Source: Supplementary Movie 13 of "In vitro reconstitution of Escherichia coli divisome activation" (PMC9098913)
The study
The authors put purified E. coli cell division proteins on glass-supported lipid bilayers, with no cells, and use fluorescence microscopy to study how the membrane anchor FtsA interacts with itself, with FtsZ and with the cytoplasmic peptide of FtsN. They compare wild-type FtsA with the hyperactive mutant R286W.

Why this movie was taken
It belongs to the photobleaching (FRAP/FRET) experiments on 0.4 µM FtsA R286W, labelled with Cy5 (acceptor, top row) or Cy3 (donor, bottom row). Columns: FtsA R286W alone; with His-tagged FtsNcyto attached to the membrane; with FtsNcyto and 1.25 µM FtsZ. FtsN and FtsZ are unlabelled here. Components were added sequentially in one experiment. After five pre-bleach frames, Cy5 is bleached in a rectangular region; the Cy5 signal then reports protein exchange and diffusion, and the Cy3 signal is read for FRET, a measure of self-interaction. Membranes contain 0.25% Tris-NTA lipids. Two frames per second, about 24 s. Scale bars 5 µm.

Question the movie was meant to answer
Do FtsNcyto and FtsZ affect the self-interaction and membrane exchange of FtsA R286W, and if so how?

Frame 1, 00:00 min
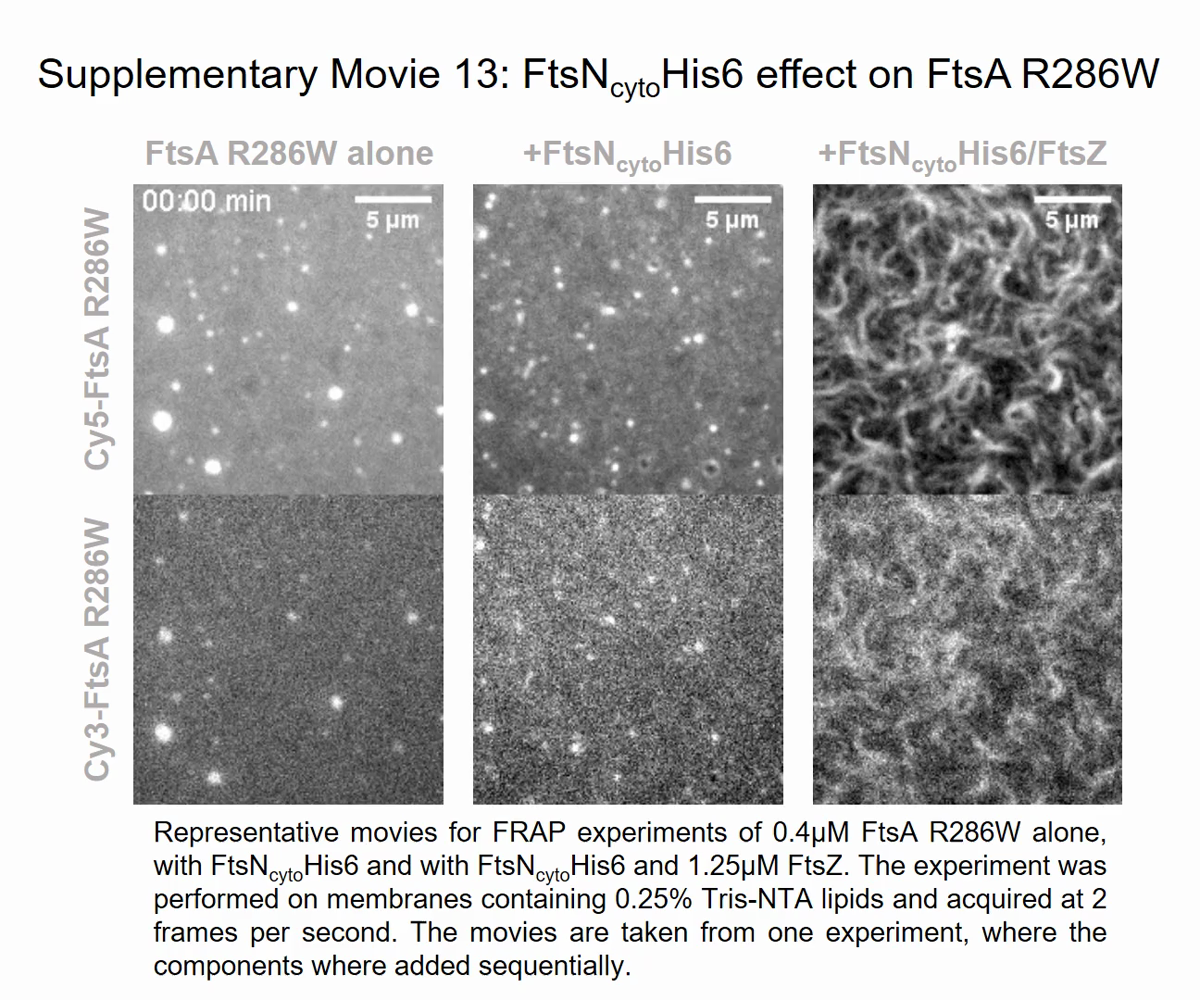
FtsA R286W is peripherally bound to a supported bilayer here, held, as known from other work, by its C-terminal amphipathic helix. In the cell, FtsA anchors treadmilling FtsZ filaments to the inner membrane and binds the cytoplasmic tail of FtsN, linking the cytoskeleton to septal wall synthesis. R286W is hyperactive, a property usually attributed to altered FtsA self-interaction. Here FtsN's peptide sits on Tris-NTA lipids by its His tag, standing in for the missing transmembrane helix.

Before bleaching, FtsA alone coats the membrane almost evenly, with scattered bright puncta that appear in both Cy5 and Cy3 and are probably protein aggregates or lipid-rich spots. With FtsNcyto the coat remains largely homogeneous, so any oligomers are too small or too dense to resolve. With FtsZ, FtsA is reorganised into curved, swirling bundles with depleted gaps between them. Because FtsZ is unlabelled, this pattern shows FtsA following FtsZ filaments, and the fainter Cy3 copy shows that donor and acceptor share them.

Sharing a bundle does not prove molecular contact. Destroying Cy5 will test that: Cy3 should brighten locally if FtsA molecules lie within FRET range, while Cy5 recovery will report replacement by exchange and lateral diffusion.

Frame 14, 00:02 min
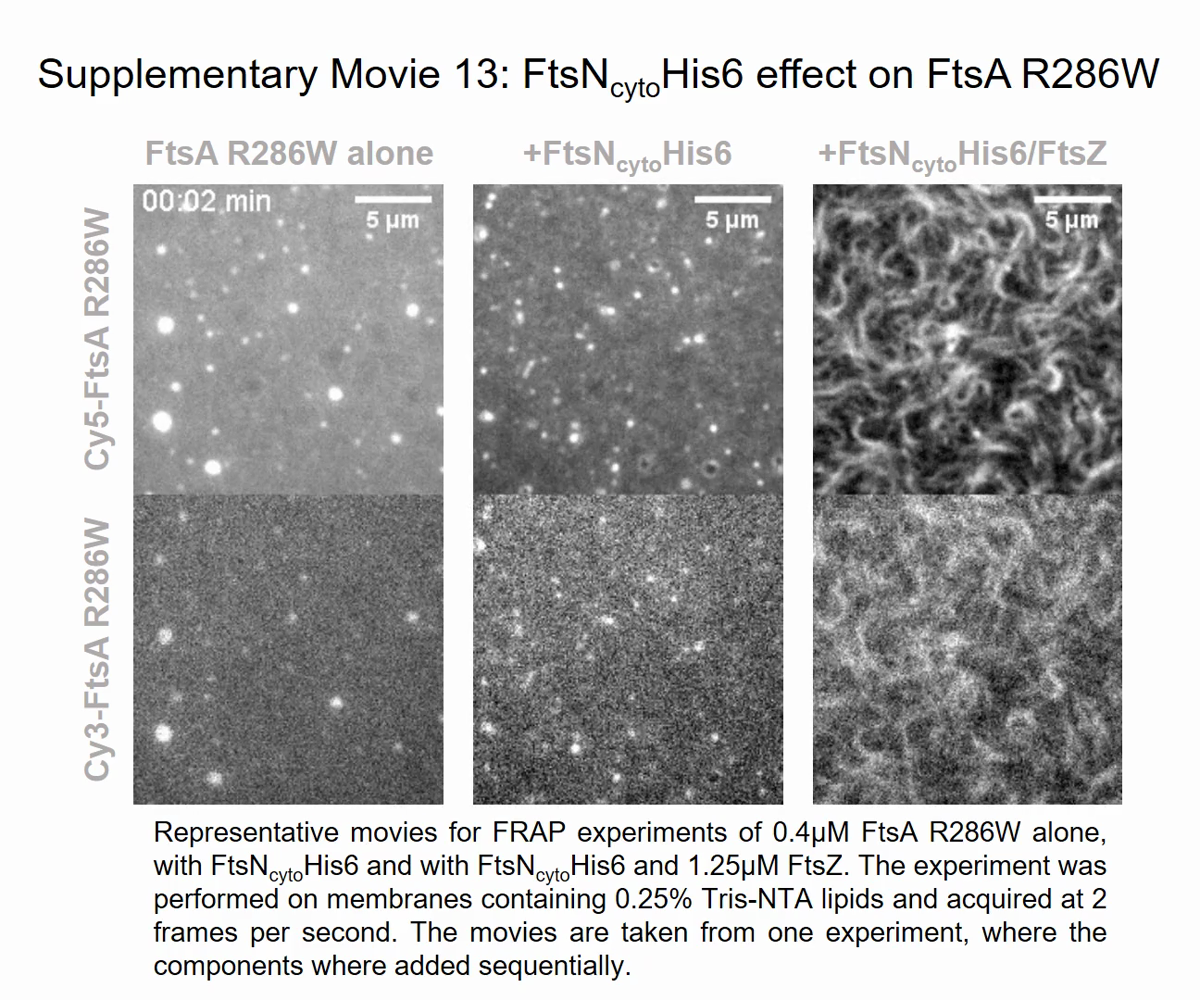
All three FtsA R286W layers are still at their pre-bleach steady state: no region has selectively lost Cy5 or gained Cy3, so nothing can yet be said about self-interaction or exchange. With FtsNcyto both dyes dim together by roughly 5% across the whole layer, which is too uniform to be local unbinding and probably reflects illumination or focus. The bright puncta, with or without FtsNcyto, keep their positions over these two seconds. That fits the earlier guess of aggregates or lipid spots stuck to the support, and it makes them poor reporters of the mobile FtsA around them.

With FtsZ, FtsA keeps almost the same network of curved bundles. This does not mean the filaments are static. In similar reconstitutions FtsZ treadmills at about 50 nm per second [PMC6917738], so filament ends would shift by only about 0.1 µm in this time, and subunits can turn over within a bundle of unchanged shape. An even coat or stable bundle therefore hides any binding, unbinding and diffusion, which the bleach should expose.

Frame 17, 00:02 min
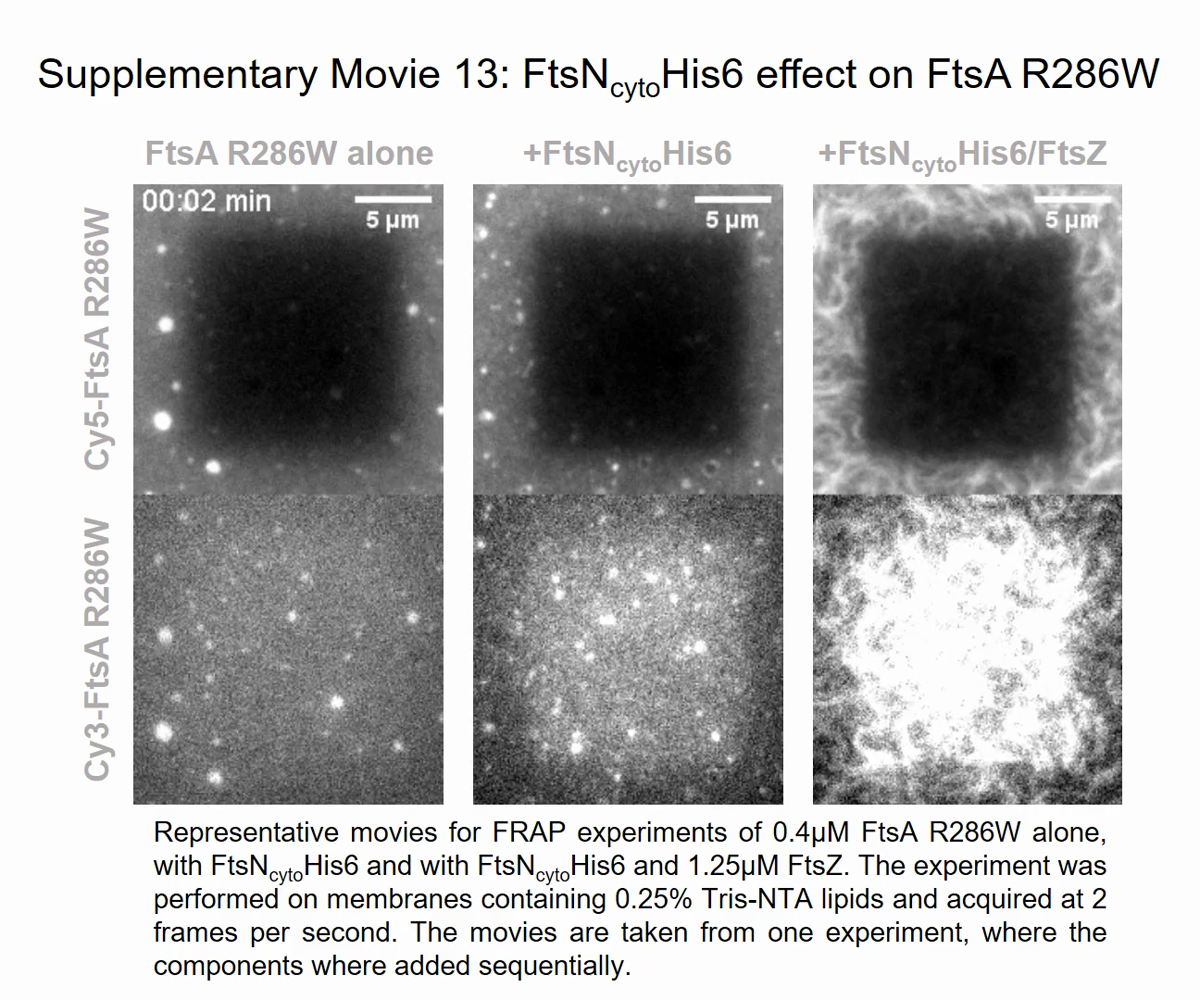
FtsA R286W molecules prove to lie within FRET range of one another, typically under about 10 nm. Where Cy5 has been destroyed, Cy3-FtsA brightens in the same patch because its donors no longer pass energy to acceptors. The rise is weak and diffuse for FtsA alone, clearer with FtsNcyto, and strong enough to saturate the display along the bundles with FtsZ. This fits FtsNcyto promoting self-interaction and FtsZ filaments packing FtsA closer still, although denser membrane binding alone would also raise FRET, and display scaling prevents comparing efficiencies by eye. FRET quenching probably also contributed to the faint pre-bleach Cy3 bundles.

Puncta inside the patch lose Cy5 and brighten in Cy3, favouring FtsA aggregates. The Cy5 margin is more graded without FtsZ, perhaps because FtsA diffused during bleaching, but light spread could contribute. Recovery must test whether FtsZ slows that movement.

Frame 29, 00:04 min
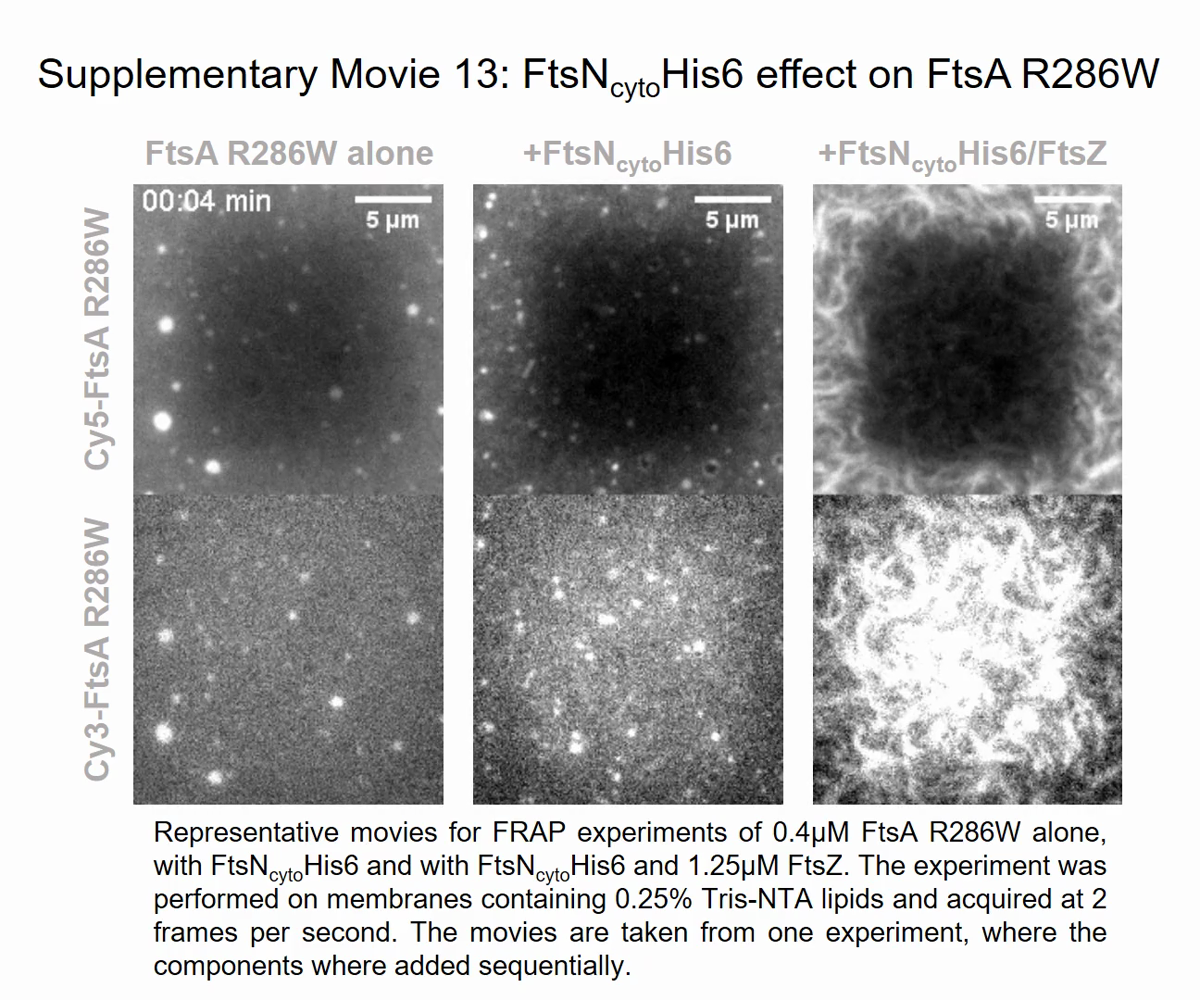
FtsA R286W alone is replaced quickly: within about two seconds Cy5 rises across the whole patch, removing about a third of its contrast with the surroundings. Softening edges point to lateral diffusion, while the early rise at the centre, about 5 µm from the edge, suggests that FtsA from solution is also swapping onto the membrane. With FtsNcyto the margin softens too and about a quarter of the contrast is lost, so replacement is at most modestly slower. Its centre looks much darker, but the unbleached surroundings also dim here, so the displayed brightness overstates the delay. Larger FtsA oligomers, held by several amphipathic helices, could explain a small one.

With FtsZ, recovery is slowest: only about a tenth of the contrast is gone. The patch keeps a comparatively sharp border, supporting the earlier suspicion that filaments restrict FtsA movement, yet faint Cy5 bundles reappear inside, so some FtsA still exchanges within the network.

Cy3 tells a matching story. More than half of the weak rise in FtsA alone is still present, and the patch with FtsNcyto dims across its whole width, while the one with FtsZ has barely begun to fall at its saturated centre. Incoming Cy5-FtsA pairing with donors and restoring FRET probably causes this, although Cy3 bleaching could contribute.

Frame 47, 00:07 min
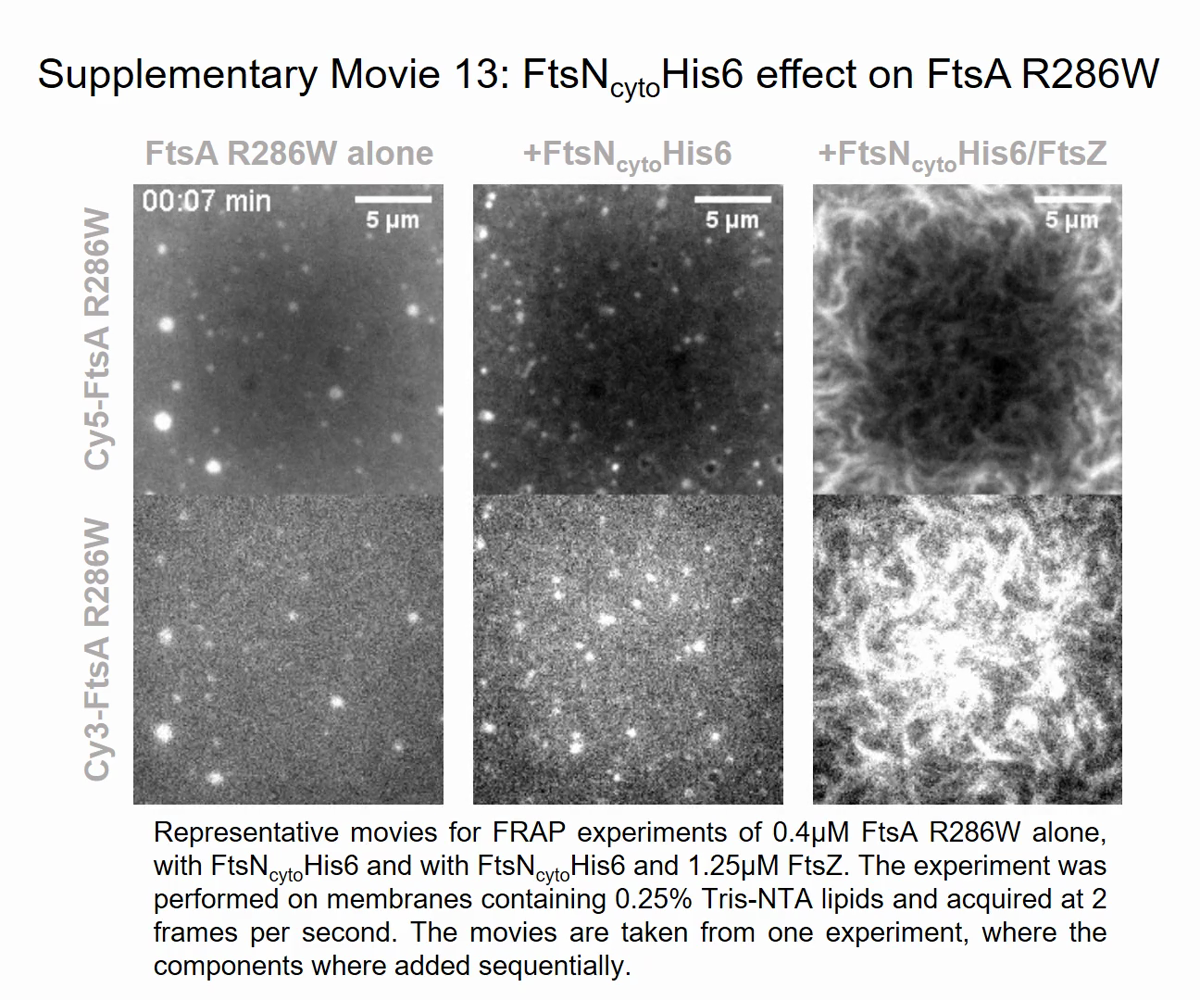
FtsA R286W keeps being replaced in all three layers, but at two paces. For FtsA alone, Cy5 has regained about half of its contrast with the surroundings and the centre is still about a third darker. With FtsNcyto, the patch has caught up to a similar fraction, so any early delay was small. Its floor rises throughout while the edges grade into the surroundings, as expected if lateral diffusion and exchange with solution act together.

With FtsZ, only about a quarter of the contrast is gone. Curved Cy5 bundles become distinct throughout the patch, including its centre, while the border softens. They reappear where bundles lay before bleaching rather than growing inward, so fresh FtsA probably docks along existing filaments, arriving from solution or by diffusing across the membrane between bundles. The scaffold thus outlasts its FtsA occupants.

Cy3 falls in step: about half of the rise is lost without FtsZ and about a fifth with it. The film with FtsNcyto dims at the centre as much as toward the margins, and the saturated FtsZ patch resolves into separate bundles. This is consistent with returning acceptors restoring FRET, though Cy3 bleaching could add to it.

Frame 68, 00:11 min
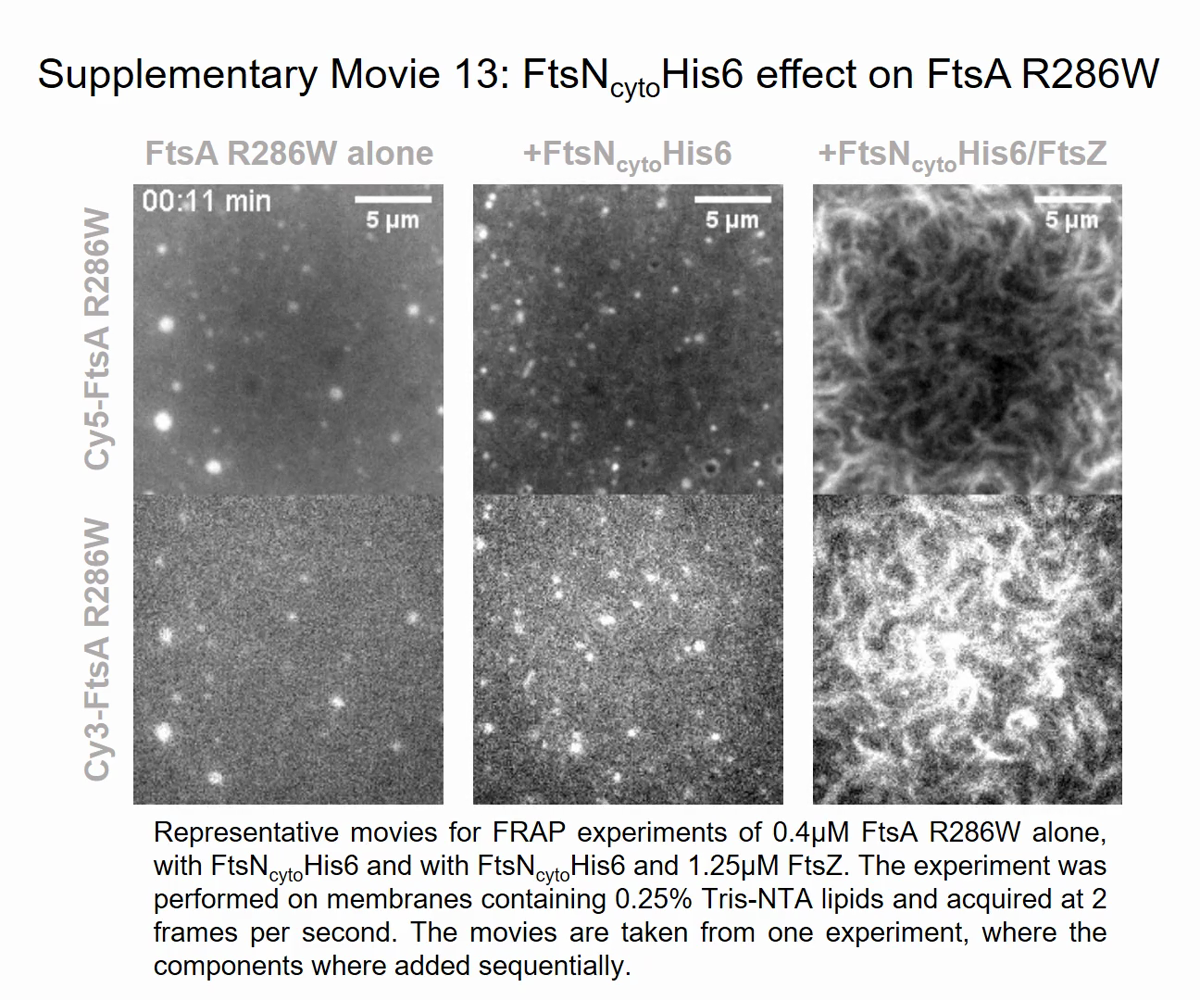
FtsA R286W without FtsZ is replaced at nearly the same pace with or without FtsNcyto, while FtsZ clearly slows it. FtsA alone is still filling, and its centre remains about a quarter darker than the surroundings. With FtsNcyto the dark centre fills to about the same level, so FtsA in these assemblies is not locked in place. With FtsZ, Cy5 bundles sharpen throughout the patch but stay much dimmer than those just outside, with only about two fifths of the contrast lost. Probably each FtsA must let go of both its filament and its neighbours before it can be exchanged.

Cy3 continues to fall with FtsNcyto, and more bundles emerge from the saturated FtsZ patch, as expected when returning acceptors restore FRET. With FtsNcyto, puncta inside the patch have regained over half of their Cy5, yet their Cy3 stays bright while the film around them dims. FtsA therefore does enter these aggregates; perhaps it adds to their surface while older donors with bleached acceptors remain inside. Their steady Cy3 argues against Cy3 bleaching as the main cause of the film's decline, although display saturation could hide some loss.

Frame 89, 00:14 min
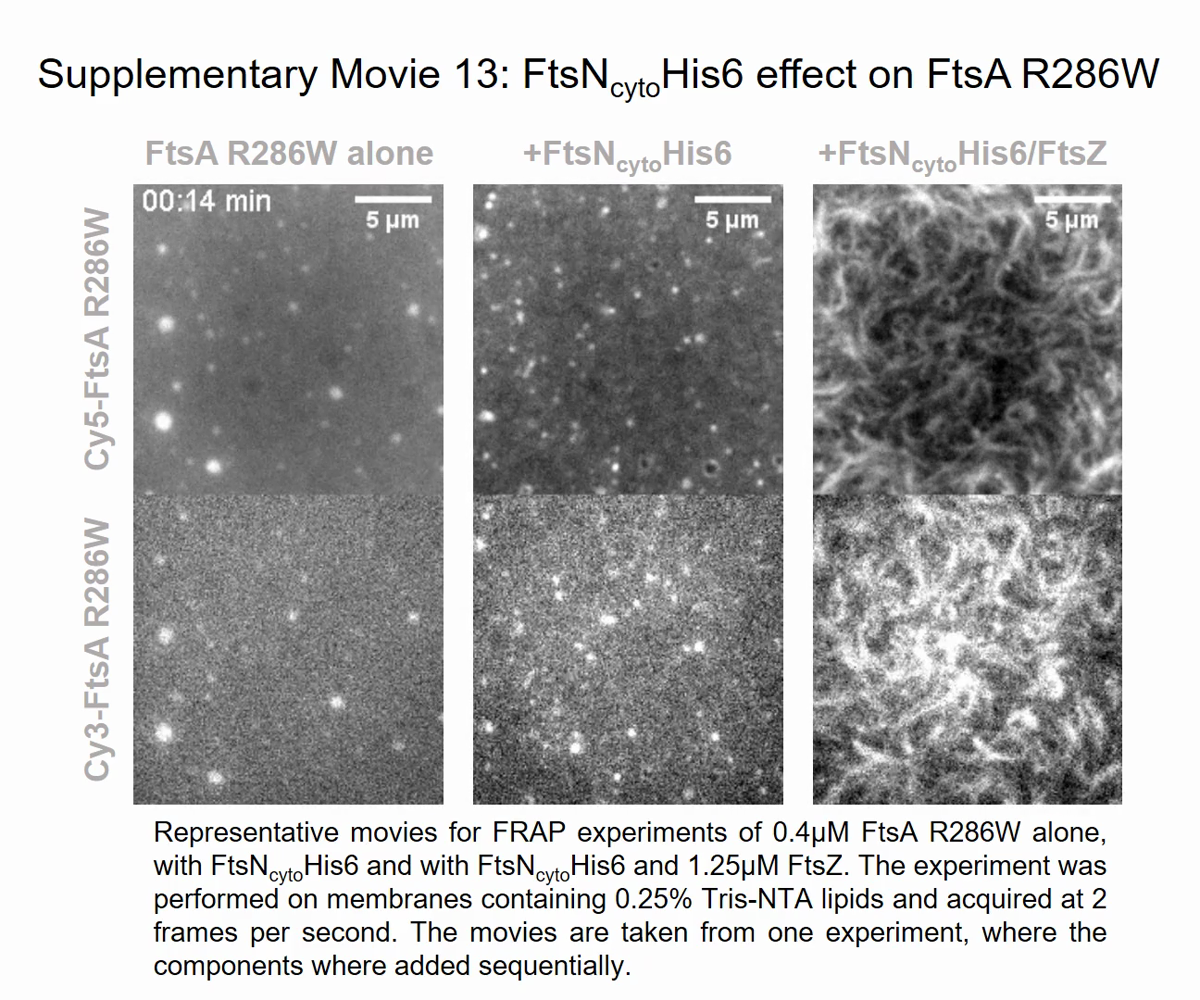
FtsA R286W is still being exchanged where FtsZ is present, on a network that changes shape only slowly. Cy5 bundles brighten throughout the patch but remain dimmer than those outside; about half of the original contrast is now gone, so much of the bleached FtsA has yet to be replaced. Most bundles keep their course over these three seconds. A small ring near the patch edge, already there before bleaching, stays in place with an open centre as fresh Cy5-FtsA outlines it again. The scaffold therefore persists while its FtsA turns over. This does not exclude treadmilling, which can renew subunits within a bundle of unchanged shape, but nothing here shows filaments moving.

With FtsNcyto, the Cy5 dip is now shallow and the Cy3 film dims further, consistent with mobile assemblies regaining acceptors. Cy3 also falls along the FtsZ bundles, staying highest near the centre. FtsA alone fills a little more, as expected late in its turnover.

